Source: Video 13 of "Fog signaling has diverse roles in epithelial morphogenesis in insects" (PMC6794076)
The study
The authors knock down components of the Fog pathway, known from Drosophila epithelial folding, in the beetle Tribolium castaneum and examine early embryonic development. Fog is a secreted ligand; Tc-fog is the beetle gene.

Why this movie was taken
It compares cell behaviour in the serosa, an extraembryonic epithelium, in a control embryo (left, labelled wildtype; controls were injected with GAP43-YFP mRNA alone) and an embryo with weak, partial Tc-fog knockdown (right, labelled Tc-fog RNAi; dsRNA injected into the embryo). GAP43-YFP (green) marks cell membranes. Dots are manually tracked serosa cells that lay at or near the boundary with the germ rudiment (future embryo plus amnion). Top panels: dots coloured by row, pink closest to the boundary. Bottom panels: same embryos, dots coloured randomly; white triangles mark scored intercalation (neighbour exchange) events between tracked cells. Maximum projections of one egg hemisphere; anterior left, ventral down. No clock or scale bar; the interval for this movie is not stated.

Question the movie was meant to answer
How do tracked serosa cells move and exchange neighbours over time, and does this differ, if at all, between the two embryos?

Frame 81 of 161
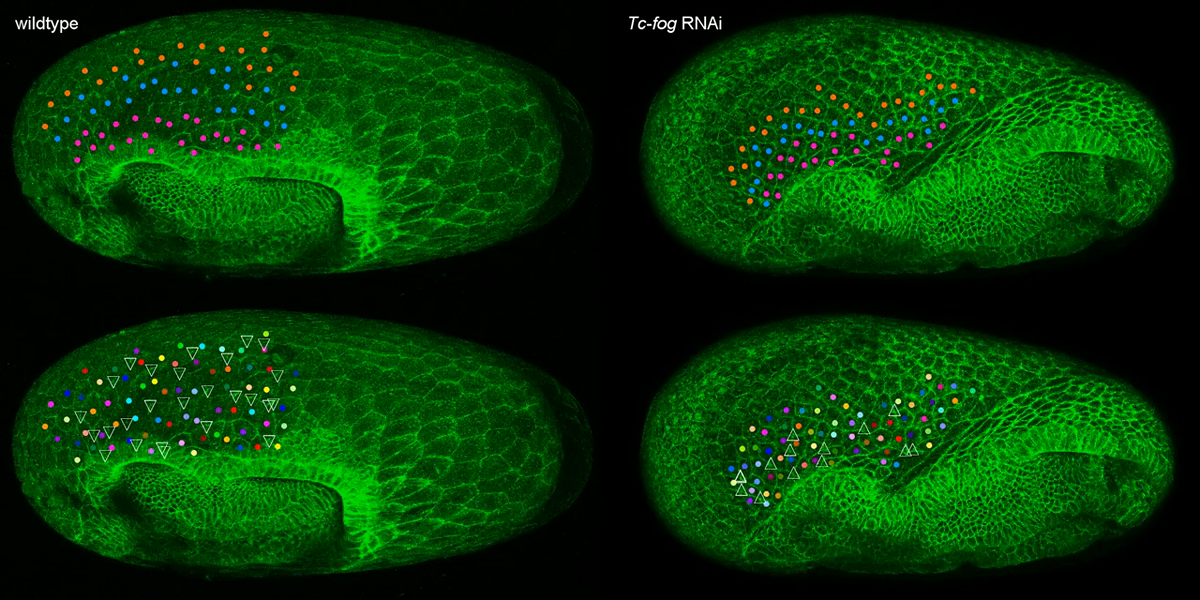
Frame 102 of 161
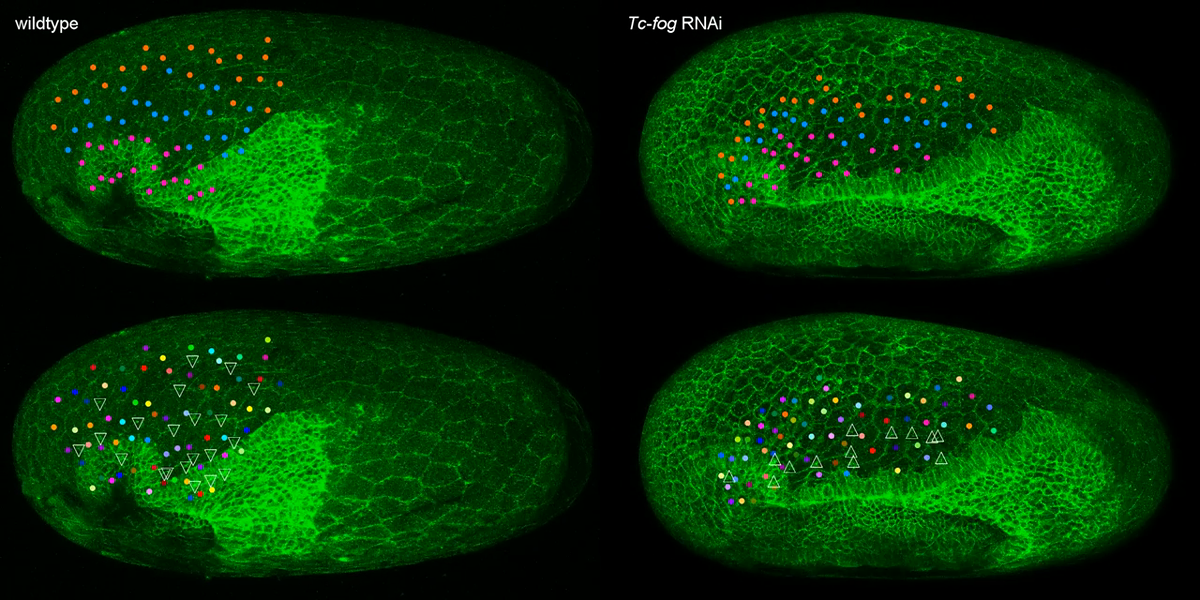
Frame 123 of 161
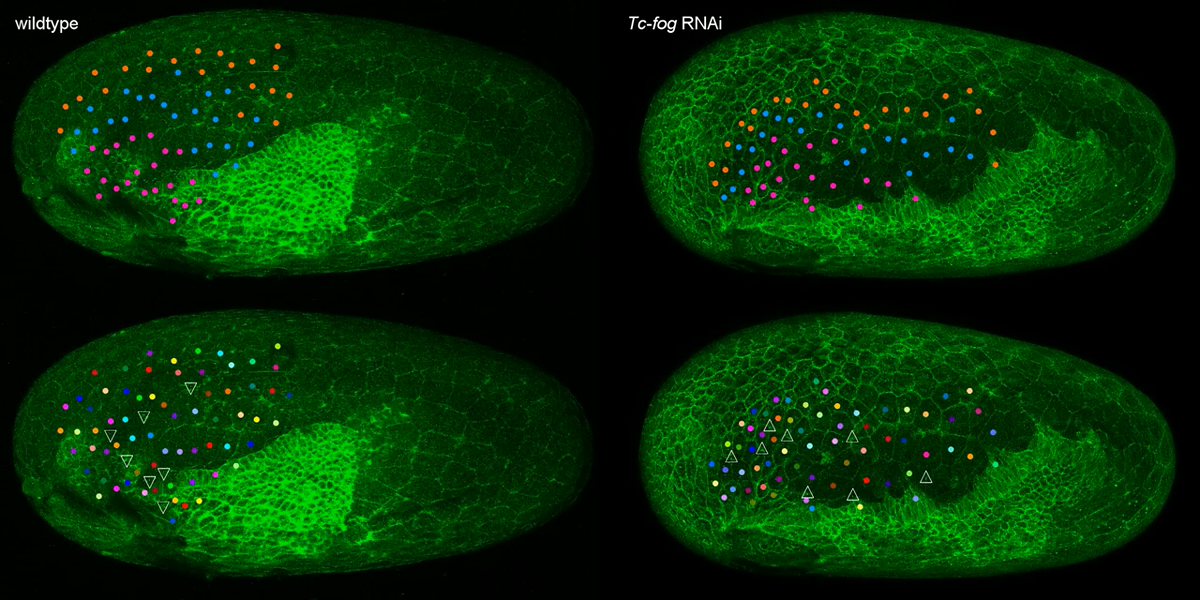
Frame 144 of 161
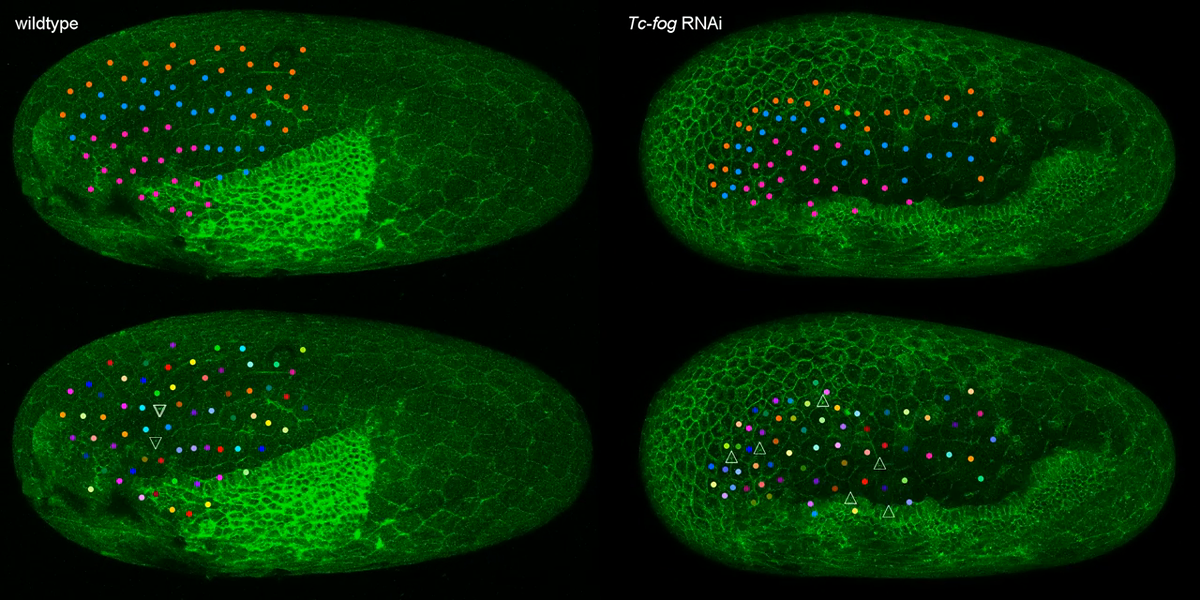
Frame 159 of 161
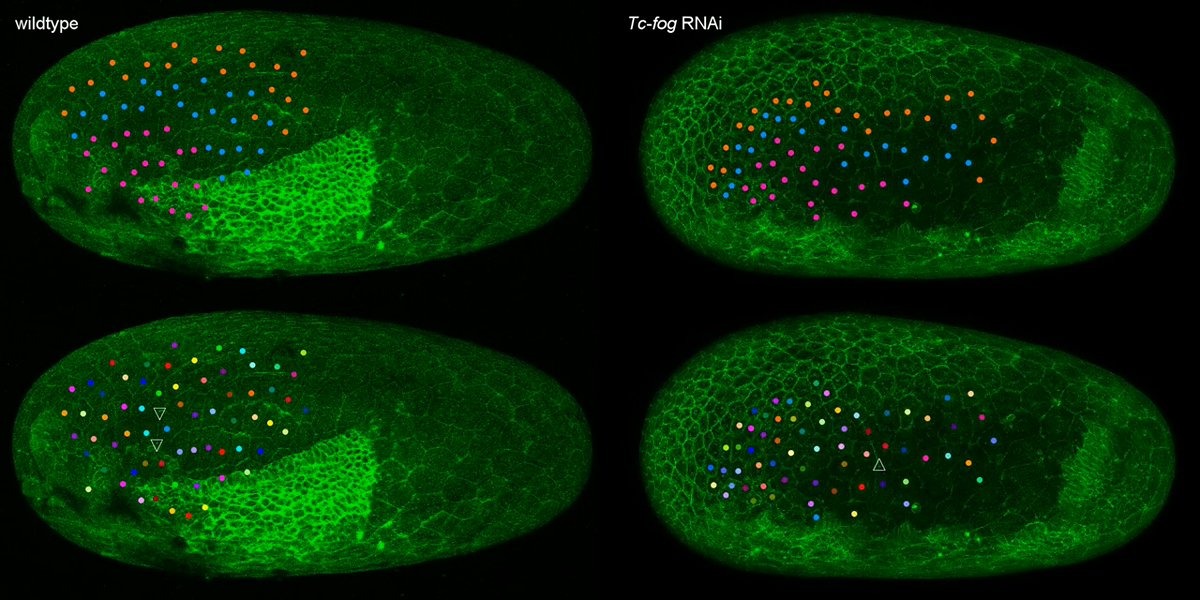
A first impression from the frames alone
Serosa flattening splits into two states in the knockdown. The frames show anterior and dorsal knockdown serosa cells staying small and strongly outlined to the end. Cells toward the posterior become large and faint, and tracked cells stay crowded near the head but sparse posteriorly. The control's tracked serosa ends nearly evenly spaced, with large, faint cells over the posterior half. Tracked cells still exchange neighbours in the knockdown, so flattening looks more sensitive to Fog loss than intercalation does. Inference: Fog may promote the change from columnar to squamous shape directly, with posterior cells thinned only because the closing rim pulls on them. Alternatively, the posterior fold pulls too late or too weakly to stretch anterior cells.

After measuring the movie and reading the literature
Weak Fog loss makes serosa flatten unevenly
In the one beetle embryo shown with weakened Fog signal, the covering layer called the serosa still spreads, but its cells stay small near the head and grow large further back, a pattern the authors already measured in seven such embryos.

The serosa is the outer cover of the beetle egg; its cells start as cuboids and flatten until the sheet wraps the embryo. What could not be shown comes first. Nothing here separates a role of Fog inside the serosa from weaker or misdirected pulling by the embryo: that needs serosa-only knockdown, cutting or force measurement. The 'two states' wording failed its test, since a smooth gradient fits better than a step and one population better than two. And an embryo without a normal posterior fold (Tc-cta, Video 7), which looked graded by eye, gave no gradient when segmented (rho 0.03); the segmentation is poor, so this is inconclusive.

What is seen, in one knockdown and one control embryo, is clear. At frame 159, 27 of 27 tracked knockdown cells in the first 30% of the egg are more crowded than the control's median cell, and 11 of 11 beyond mid-egg are sparser. The knockdown gradient is absent at frame 72 and strong from 102, and holds when both embryos are limited to the front half of the egg (0.73 vs 0.05). Anterior cells still enlarge about 2.4-3 fold, but less than in the control. At matched positions the anterior difference is secure (p=5e-9), while larger cells further back are only borderline (p=0.06). The control also passes through a weaker gradient at frames 123-136 before evening out, so lasting unevenness, not unevenness itself, marks the knockdown.

Video 14 shows visibly thicker anterior than posterior serosa, but it and the Tc-fog panel of Video 15 appear to be this same embryo. I therefore have no measured independent repeat. Control Video 10 shows no gradient (rho -0.11).

The replication is in the paper. Figure 9 plots cell area against position for 578 cells in seven knockdown and 535 cells in eight control embryos: posterior cells larger, anterior cells smaller than controls. The authors conclude that Fog coordinates flattening, and discuss pulling at the border. They count more neighbour exchange in the knockdown (2.56 vs 2.14 per cell, two embryos each), so the claim that flattening is simply more sensitive than intercalation is untested and oversimplified. The nearest other paper opened, PMC7645651, describes uneven serosa expansion in normal embryos along the other axis.

Verdict: a correct observation already published with better numbers. An uneven response to border pull is the likeliest account (about 60%), with indirect pull defects a live rival (about 30%). Nothing new is established.

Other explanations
1. Indirect: altered germ-rudiment condensation or posterior fold pulls too late, too weakly or in another direction, so anterior cells are never stretched. About 30%. For: the Fog+T48 embryo without a fold has incompletely spread serosa; the knockdown lags. Against: posterior cells enlarge strongly, so pull reaches some serosa. I earlier used the Tc-cta embryo against this rival and withdraw that, because it did not measure as graded.
2. Delay only; anterior cells would catch up. About 5%. For: the control itself shows a transient weaker gradient at frames 123-136 that disappears, so a passing gradient is normal. Against: the knockdown's anterior spacing is flat (3.52 at 123, 3.57 at 159) while the gradient persists, and Fig 9 was scored after spreading was complete.
3. Curvature or viewing-angle artefact. Under 3%. Against: persists after correction; Fig 9 uses single optical sections. The tracked cells do sit at different places in the two embryos (to about 66% vs 51% of egg length), but the difference holds in the matched front half.
4. Altered serosal size or fate. About 3%, untested.
'Flattening is more sensitive to Fog than intercalation': not tested here; the paper counts more, not fewer, exchanges per cell in knockdown (2.56 vs 2.14; 163 and 171 cells, two embryos each).

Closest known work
PMC6794076 (opened, the source): same observation in 7 knockdown and 8 control embryos, and the same two ingredients (Fog role in flattening, border pull). Left as new: nothing established; the reader's 'two states' wording differs but is not supported.
PMC7645651 (opened, passages), nearest other paper: wild-type Tribolium serosa expands about 3-fold, ventral cells near the window 29% smaller than dorsal, dorsal tension rises with stretch. Same tissue and non-uniform expansion; differs in axis (dorsoventral) and has no Fog knockdown in the passages read.
PMC6231767 (abstract only): Megaselia serosa spreading limited by yolk-sac coupling; another species and mechanism.
PMC4359740 (abstract only): TGF-beta controls follicle cell flattening autonomously in Drosophila; another tissue and signal.

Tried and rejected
Went against or failed: (a) Tc-cta Video 7 segmentation, rho 0.03 (n=155 and 168), over-splits faint cells, so the earlier by-eye claim of an independent repeat is withdrawn. (b) Step and two-component models lose to a gradient in the knockdown; in the controls a step or two components often scores slightly better, where there is little trend. (c) Control has a transient gradient at frames 123 and 136. (d) Matched 0.3-0.4 and 0.4-0.55 regions do not differ significantly at frame 159 (p=0.7, 0.06); 0.4-0.55 reaches p=0.04 only at frame 144. (e) Watershed of Video 14 frame 188 gives the same trend (rho 0.43, 233 regions) but over-segments faint cells, and fails on control Video 10, so it is not used. (f) Automatic thickness: sagittal values include zero and negatives; transverse FWHM 17 px anterior vs 10 px posterior at frame 188 is crude and depends on imaging angle. (g) Same-embryo test with Video 14: correlation peak 0.173 vs 0.066 for the control; modest, supported by the same posterior hole and outline. (h) Search for Munster et al. did not find it.

